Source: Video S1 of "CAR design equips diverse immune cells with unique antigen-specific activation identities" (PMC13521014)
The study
The authors put anti-CD19 chimeric antigen receptors (CARs) of three designs into human cord blood stem and progenitor cells, let these develop into immune cells in NOG-w41 mice, and compare how the different immune cell types respond to CD19.

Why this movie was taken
To look at how the CAR cells behave with targets. Spleen-derived human T cells (CD3+, GFP+) carrying the 4-1BB/ζ CAR were sorted onto A549 human lung tumour cells expressing CD19 and mKate, at a 1:1 ratio. Single field, label-free quantitative phase imaging (Livecyte, 10×), in grey; no fluorescence is displayed. The authors told effector and target cells apart by morphology, checking targets by mKate. One image every 15 min for 48 h; clock printed at bottom left, apparently h:min:s. Scale bar 200 µm.

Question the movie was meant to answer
How do the effector and target cells behave towards each other during co-culture?

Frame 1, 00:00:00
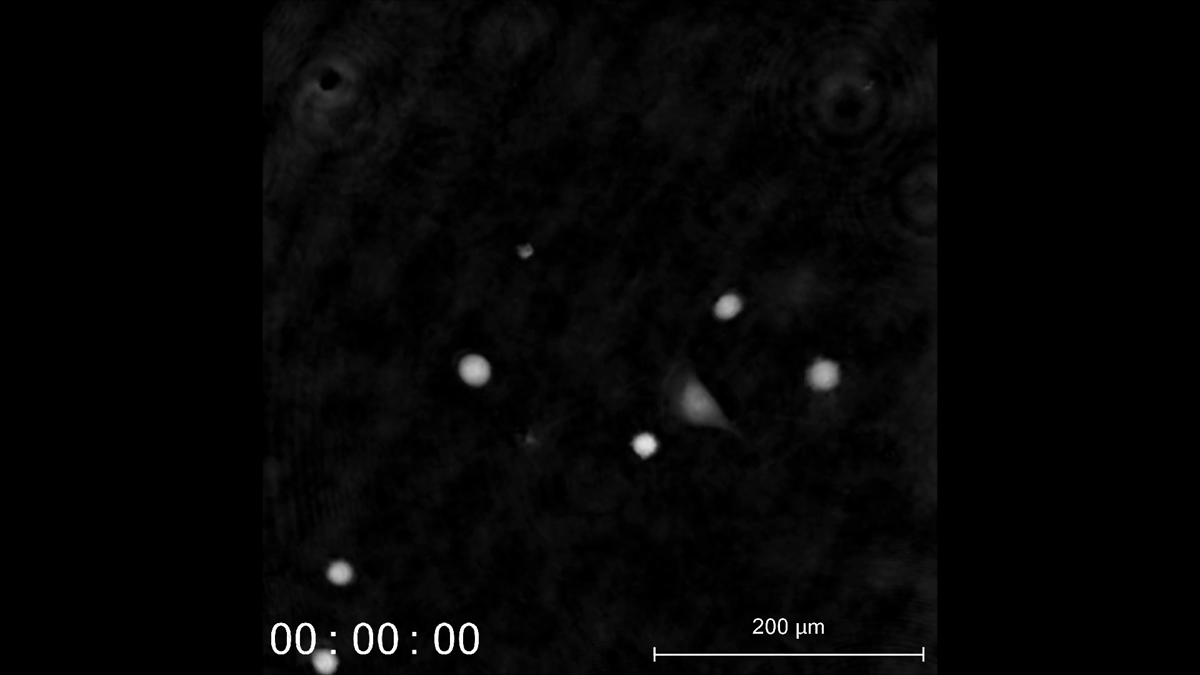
The system pairs human T cells, developed in mice from CAR-engineered cord blood progenitors, with A549 lung carcinoma cells made to display CD19, a B-cell antigen that epithelial tumour cells normally lack. The CAR binds CD19 directly, without MHC presentation. Its ζ chain supplies the activation signal and 4-1BB adds co-stimulation. In other CAR T-cell systems, a crawling T cell that meets antigen stops, forms a synapse, releases perforin and granzymes, and may later proliferate. The experiment asks whether these T cells find, hold and kill their targets, or whether the tumour cells survive and divide.

At the start the two populations have not visibly engaged: the cells lie scattered, with tens of micrometres between most of them. One tumour cell has already adhered and spread into a thin wedge with a drawn-out tail. Phase signal reports dry mass along the light path, so this flattened cell looks dimmer than the compact round ones. Most round cells measure roughly 18–24 µm, large for T cells, so they are probably A549 cells that have not yet spread, although a rounded dividing or dying cell would look similar. The small body of about 12 µm could be a T cell or a fragment; its later motility should help to decide.

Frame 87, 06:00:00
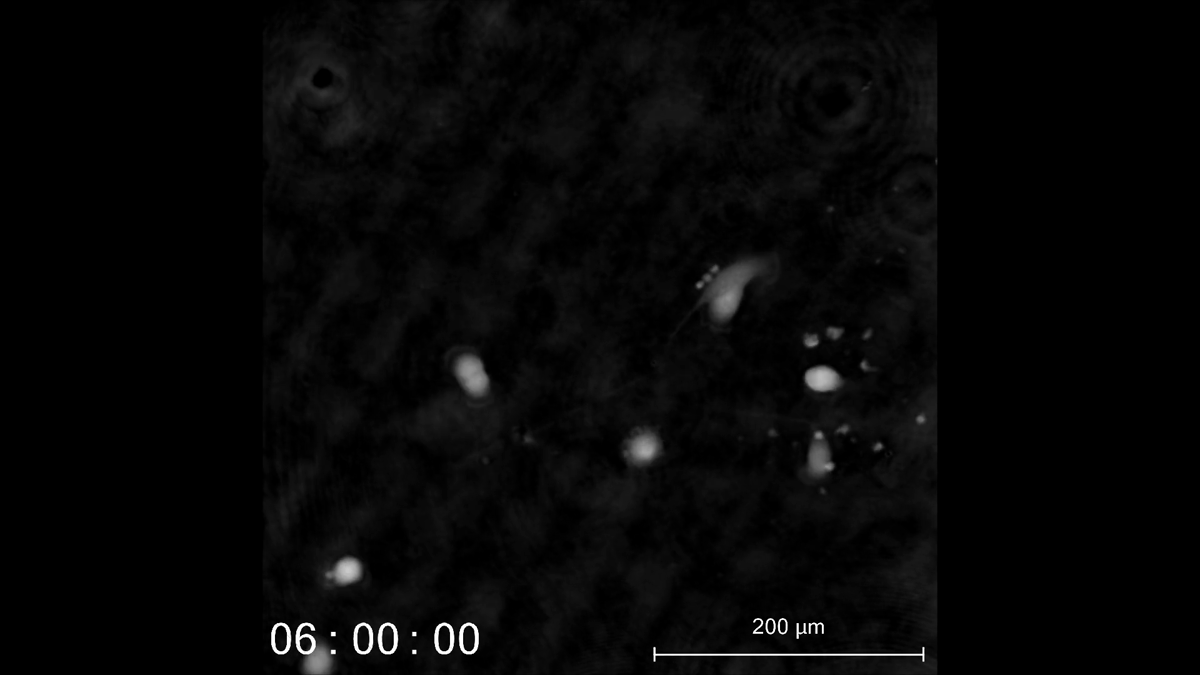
The T cells are now finding targets and staying with them. A body about 11 µm wide touches the upper tumour cell at 0:30, slides along it, leaves by 1:00 and reaches the large round cell by about 2:15, as a crawling T cell would when it probes one target and moves on. If it is the small body seen at 0 h, it covered about 80 µm in the first 15 min. Small bodies increase from one or two to around a dozen by 6 h; this is short for that much proliferation, so most probably migrated or settled into view. Two stop beside the large cell by 2:30 and stay to 6 h. This retention fits CAR binding to CD19, perhaps with chemokine recruitment, but phase imaging cannot show synapses.

Meanwhile, two tumour cells divide. The wedge-shaped cell rounds and cleaves by 1:00, and its daughters separate and respread. One acquires small cells from 2:30; the other crawls to the upper tumour cell with several at its rear, and the two cannot be told apart by 6 h, probably because they overlap. The left cell, with no T cell attached, becomes spherical and cleaves into two touching bodies at 4:00; from 5:00 they form one elongated body, so the daughters either press together or cytokinesis is regressing. No contacted target has burst or collapsed, so engagement has so far preceded any visible killing.

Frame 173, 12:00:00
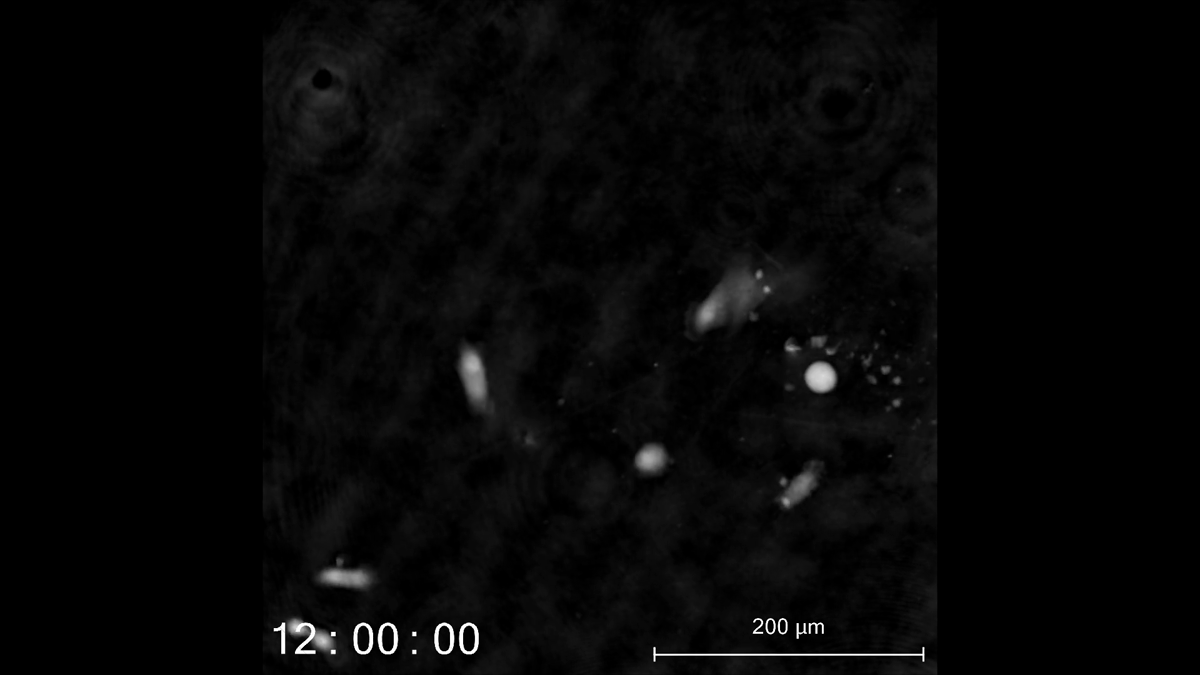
The T cells keep hold of their targets, but holding has not yet become visible killing. Two small cells stay on the tumour cell at lower right for all six hours and ride along as it crawls away from the large round cell. Others stay with the overlapping upper pair, whose two lobes can be told apart again until about 9 h. Such retention fits lasting CAR–CD19 adhesion, though contact alone does not prove CAR signalling or granule release.

Beside the large cell the small bodies change in kind. Free bodies of T-cell size (7–13 µm) number only about three to five, while those under 5 µm rise from almost none at 6 h to around ten by 10–12 h. No tumour cell has broken up, so these are probably pieces of dying effector cells, though shed tumour material is possible.

Target proliferation continues: the lower-left tumour cell, with a small cell beside it, cleaves into two touching bodies by 8:45, which then form an elongated bar, probably both daughters respreading. The cell at the bottom edge rounds and cleaves at 11:15. The left body stays a single bar. The large cell becomes spherical and denser in phase by 11:00; this could be mitotic rounding or injury-induced retraction, but its smooth, unblebbed outline favours mitosis.

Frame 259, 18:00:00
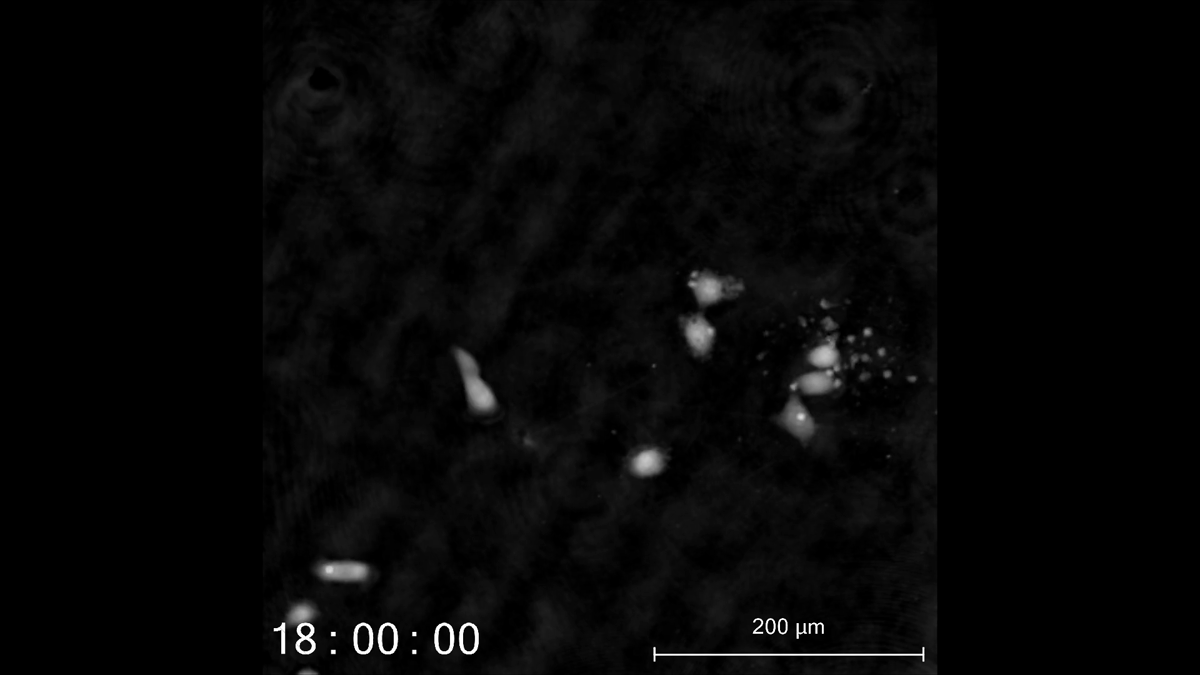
The tumour cells are still completing division and recovering their shape under T-cell contact, so sustained engagement has not yet visibly become killing. The large dense cell cleaves into two similar daughters by 12:15, which settles the earlier question in favour of mitotic rounding. Small cells move in from the surrounding cluster and touch both daughters over the next hours. The daughters stay fairly compact, and the lower one has begun to elongate by 18 h.

The upper pair resolves into two cells joined by a neck at about 14 h. Both retract from broad, thin shapes into compact, ragged ones with small cells attached, and the neck thins to a thread before they part at 15:45; they touch again by about 17:30. CAR-triggered injury could weaken their adhesion this way, but ordinary retraction during migration would look similar. The lower-right cell warns against equating retraction with death: it compacts by 15 h, then respreads and crawls to the daughters by 18 h. A dense spot overlying it is probably a T cell; phase imaging cannot show whether it is on top or internalised.

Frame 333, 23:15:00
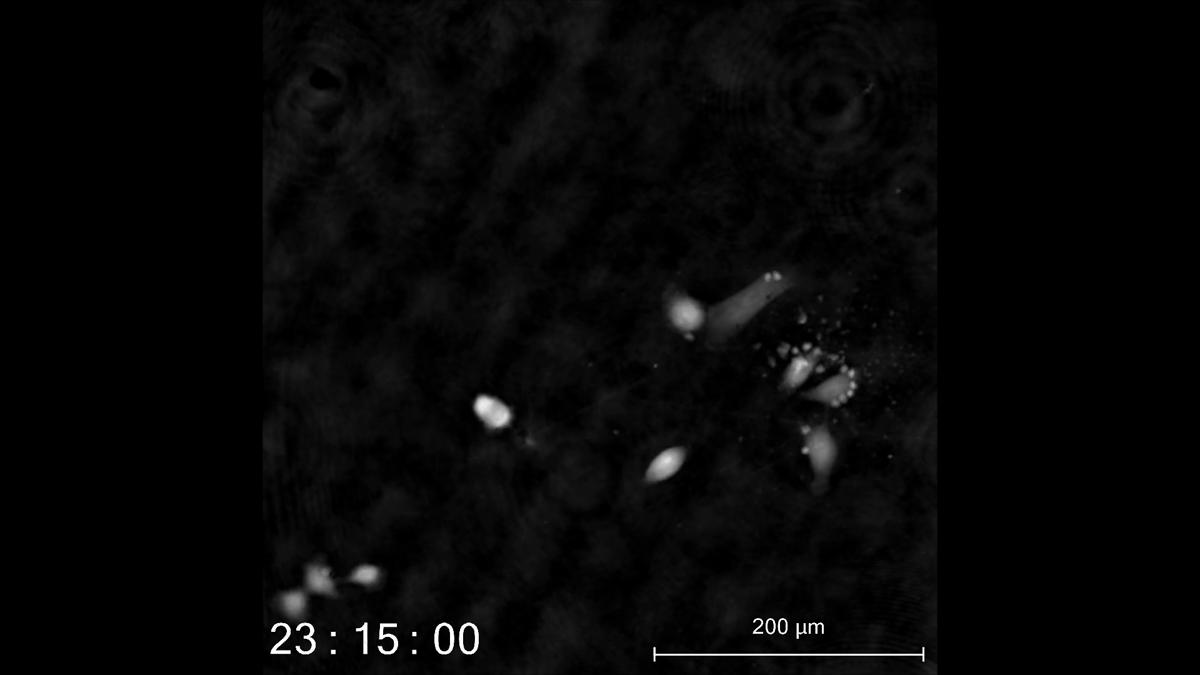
The T cells are gathering on the two new daughters, yet the tumour cells keep spreading and crawling, so crowding has not become visible killing. Small bodies from the loose cluster come to line the cluster-facing side of each daughter, about half a dozen on the lower one by 23:15. With fewer left free nearby, recruitment explains this better than proliferation, probably through CAR–CD19 retention. Many are only 6–8 µm wide or less, so some could be fragments.

The upper cell of the former pair flattens behind a broad lamellipodium and migrates with two small cells still attached, making lethal injury an unlikely cause of its earlier retraction. The lower-right cell also crawls away; two small cells sit at its edge from 20:45, suggesting its dense spot was a surface T cell.

The lower-left bar resolves into two bodies that are fully apart by 23:15, supporting two daughters that had lain pressed together. The left body, with no obvious T cell attached, is still about 60 µm long at 23:00 and is a dense, two-lobed ball by 23:15, drawn to its lower end. So sudden a recoil suggests the upper end lost its grip and elastic and actomyosin tension pulled it in, rather than mitotic rounding; the two lobes fit its cleavage at 4 h.

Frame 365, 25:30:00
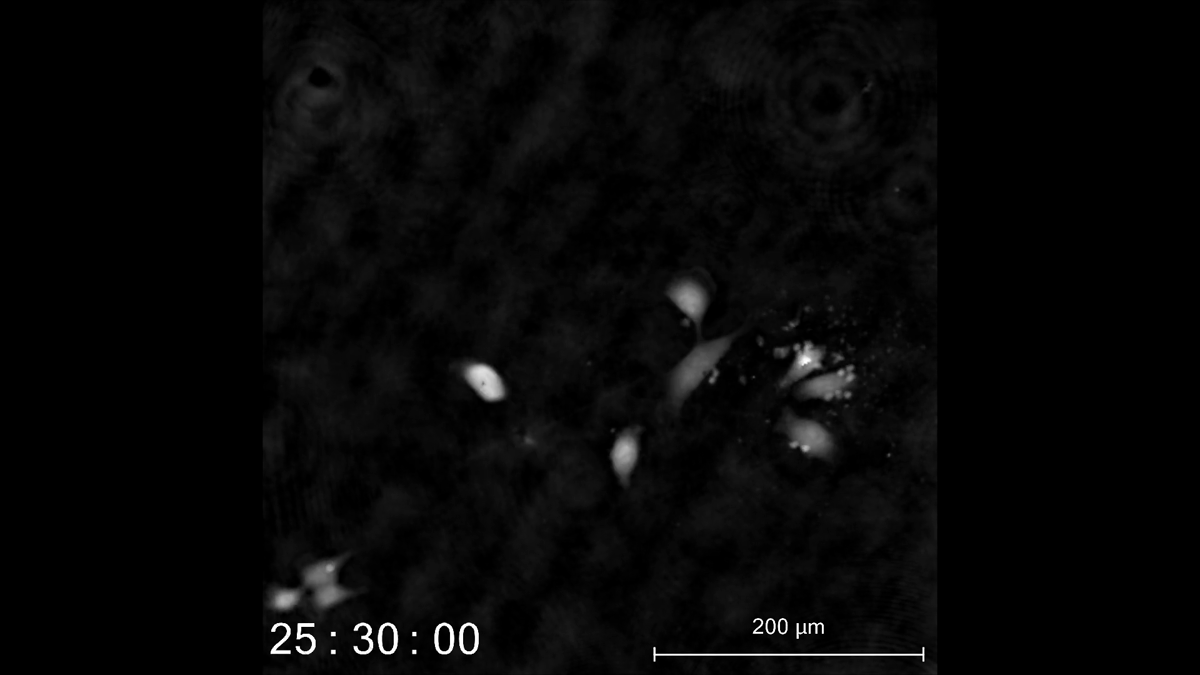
The T cells remain attached while their targets reshape and crawl, so contact still shows no visible lethal effect. The flattened upper tumour cell draws in its T-cell-bearing end by 23:30, bringing both small cells over its body, then pushes a thin lamellipodium the opposite way. Its passengers end up along the trailing flank, probably swept back by retraction and membrane flow, while a thin strand links it to its neighbour. Such remodelling needs working actin and adhesions, which argues against advanced injury. The lower-right cell likewise turns with its small cells still attached.

The upper of the two recent daughters is the best candidate for damage: small bodies now overlap its narrow, ragged form. Their stacked mass would raise the phase signal, so its brightness does not show condensation.

The dense left body, without obvious T cells, stretches out again to about 45 µm behind a thin lamella without dividing, so its recoil was reversible contraction.

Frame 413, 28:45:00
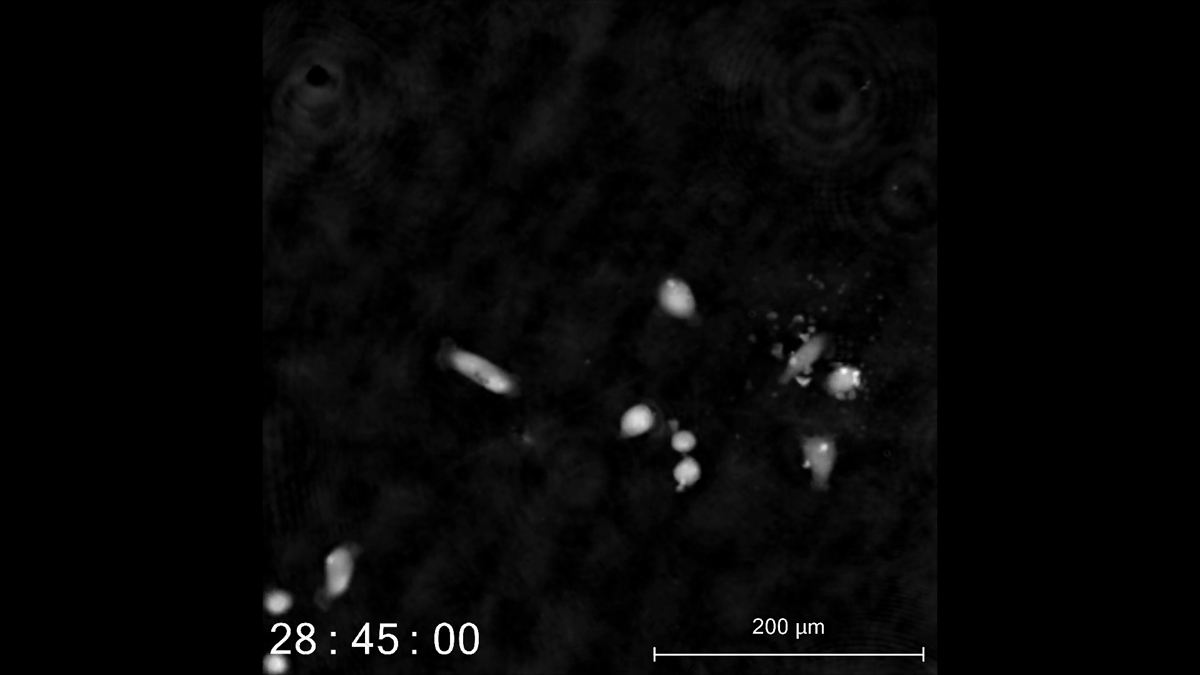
The T cells' longest-held target divides while still carrying them, which argues against imminent killing. The lamellipodial tumour cell crawls away from its upper neighbour, narrows to a spindle by 27:00 and draws in its long tail. Between 28:00 and 28:30 it shortens from about 64 to 34 µm and thickens, and by 28:45 it is two smooth, round bodies of about 17–20 µm joined at a point. Their combined phase signal matches the single cell's, as division without loss of material requires. Rounding and cleavage within 45 min resemble the wedge-shaped cell's division in the first hour. The small cells stay at the outer pole of one body, and a small body lies beside the other. Respreading would confirm daughters.

In the T-cell cluster, the upper daughter is a smoother spindle with small cells mostly alongside it, so my earlier suspicion of damage now looks weaker. Its sister becomes compact by 28:45 with small bodies on it, making it the better candidate for injury, although prophase or ordinary retraction would look similar.

The left body lengthens to about 60 µm with thin protrusions at both ends and no clear cleavage, again favouring reversible contraction.

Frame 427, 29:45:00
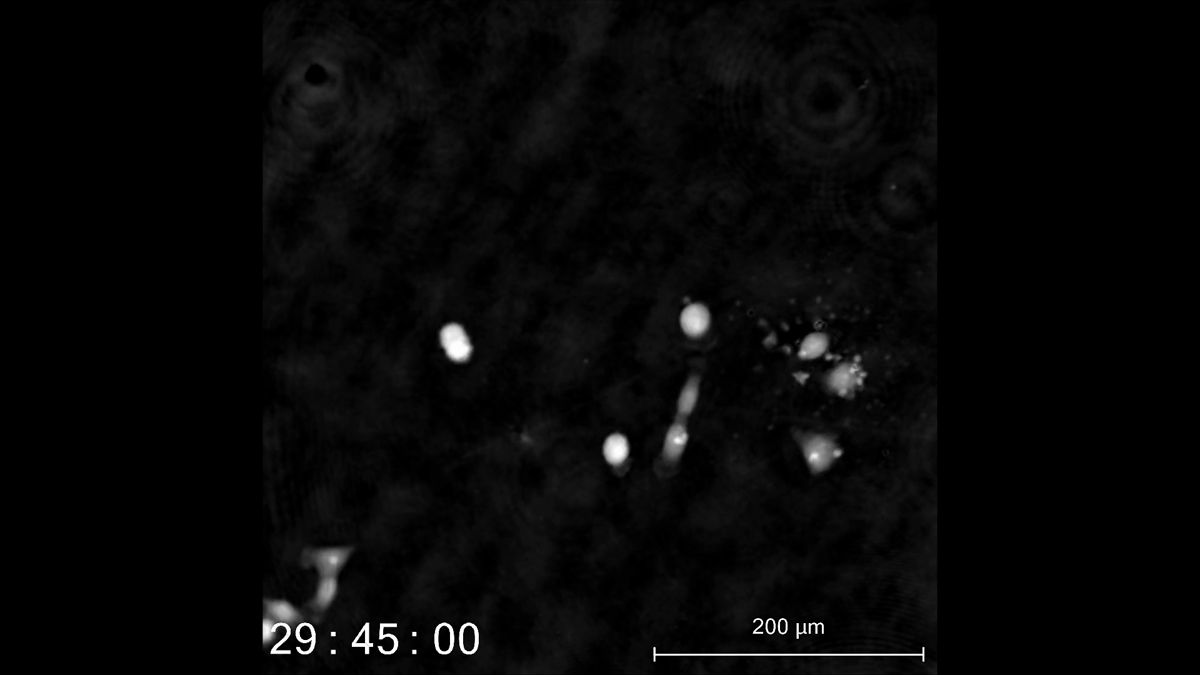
The T-cell-bearing tumour cell did divide: its two round products have become elongated daughters within an hour. From 29:15 each extends a thin lamellipodium away from the other, and the pair stretches from about 45 to nearly 90 µm while still joined by a narrow neck, which is probably a midbody or stretched membrane. This ordered respreading rules out fragmentation. The small cells end up as dense spots over the lower daughter, so T-cell contact probably passed mainly to one daughter.

In the cluster, the compact sister spreads and dims again with small bodies still attached, weakening my suspicion of injury, while the upper daughter now rounds. The lower-right cell contracts to a dense ball by 29:30 and respreads within 15 minutes, too quickly and completely for death.

The left body, without obvious T cells, shortens from over 60 to about 30 µm and becomes dense and slightly two-lobed. It has looked two-lobed at intervals since its cleavage at 4 h, so the lobes alone do not show a new mitosis.

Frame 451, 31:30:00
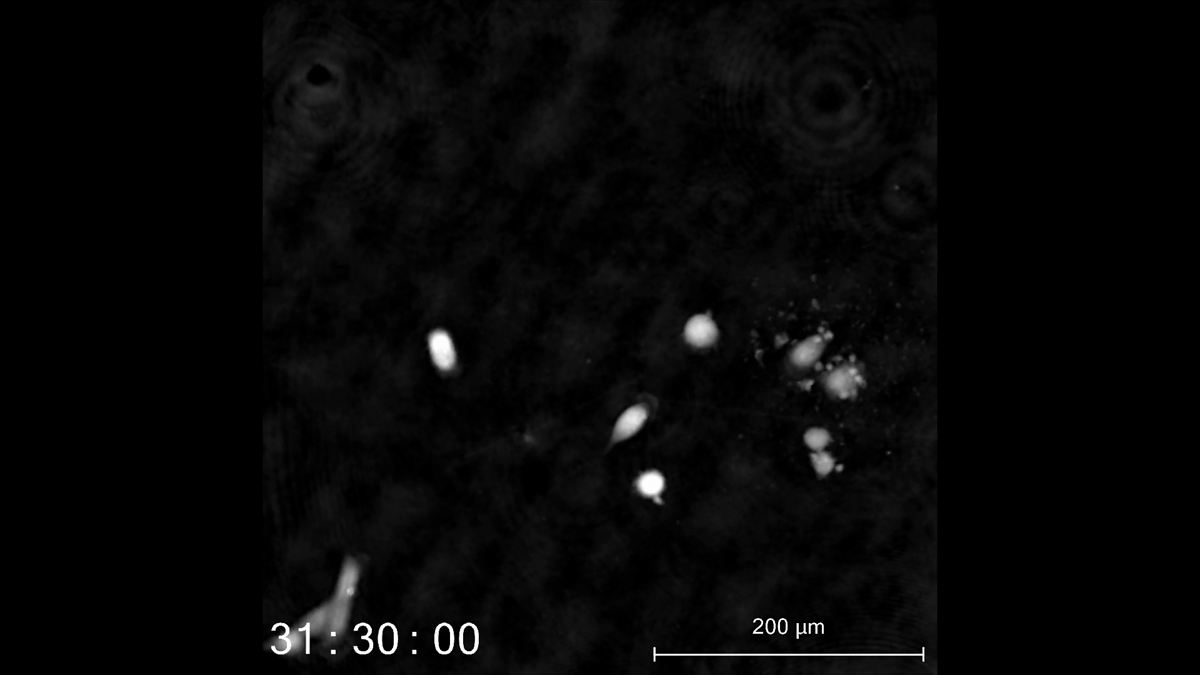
The clearest event is another tumour-cell division with T cells attached. The lower-right cell draws in from a spread triangle by 30:15 and stays spherical until 30:45, with a small cell on either flank; by 31:00 it is two equal, touching bodies. Rounding followed by symmetric cleavage fits mitosis well. By 31:30 the attached small cells lie mainly with the lower daughter, so contact has been inherited unequally.

The two joined daughters from 28:45 draw together and look like one compact body by 30:15. They had cleaved to a narrow neck and their combined phase signal is unchanged, so either the still-connected daughters overlap or the furrow regressed and cytokinesis failed. The body briefly touches its neighbour, separates, and remains dense and round to 31:30 with small bodies at its edge. The neighbour, without obvious T cells, polarises and crawls away with a leading lamellipodium and a thin tail.

The left body alternates between round and elongated without cleaving, which favours repeated contraction. The clustered T cells still hold both targets without visible lysis.

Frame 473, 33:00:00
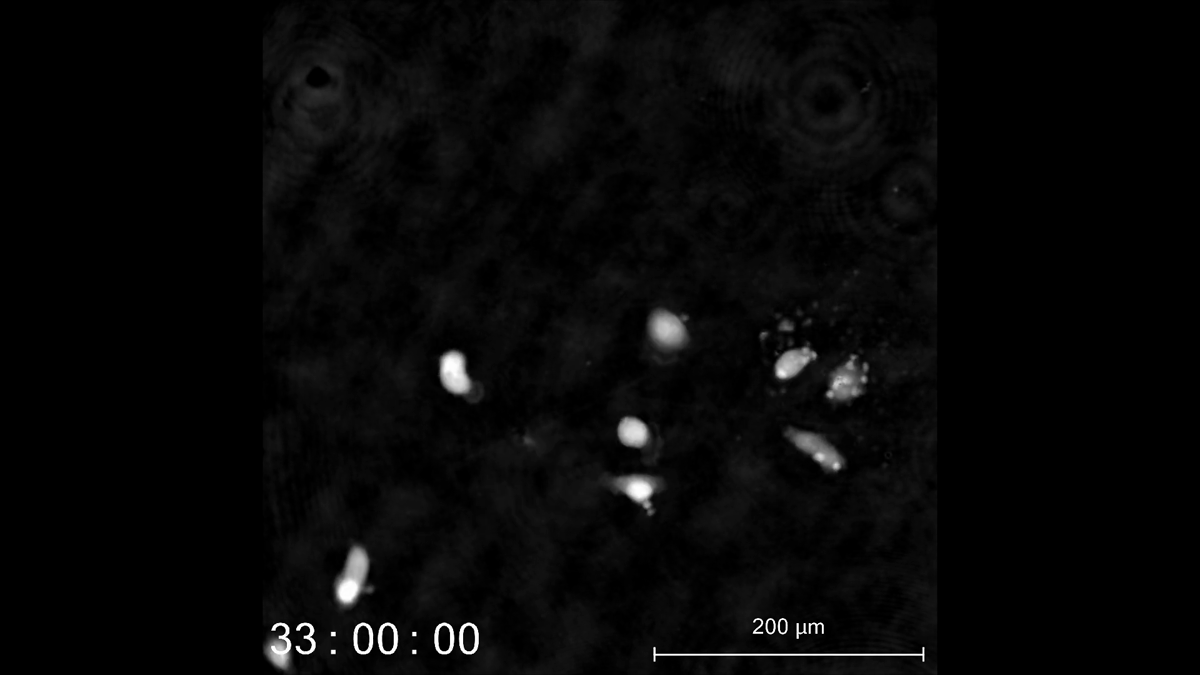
The tumour cells respread and crawl with T cells attached, so no lethal hit is visible yet. The dense lower-centre body, where the 28:45 daughters merged, pushes out thin lamellae from 31:45 while a short chain of small cells holds its lower edge, which favours reversible contraction over injury. The upper tumour cell roughens at its margins at 31:45, perhaps by blebbing or retraction, but is smooth by 32:00 and moves about 25 µm from the cluster with a small cell at its rear.

The two equal bodies from the lower-right division flatten into one continuous spindle by 32:00, about 55 µm long by 33:00, with the small cells at one end. They are probably daughters lying end to end before abscission, although a regressed furrow would look the same; this repeats what the lower-centre pair did after cleaving.

At lower left, a thread between the bar and the cell at the bottom edge parts between 32:45 and 33:00, and the bar contracts into a dense rear.

In the cluster, the upper target smooths and leaves some small bodies behind; its sister stays ragged and covered, but intact.

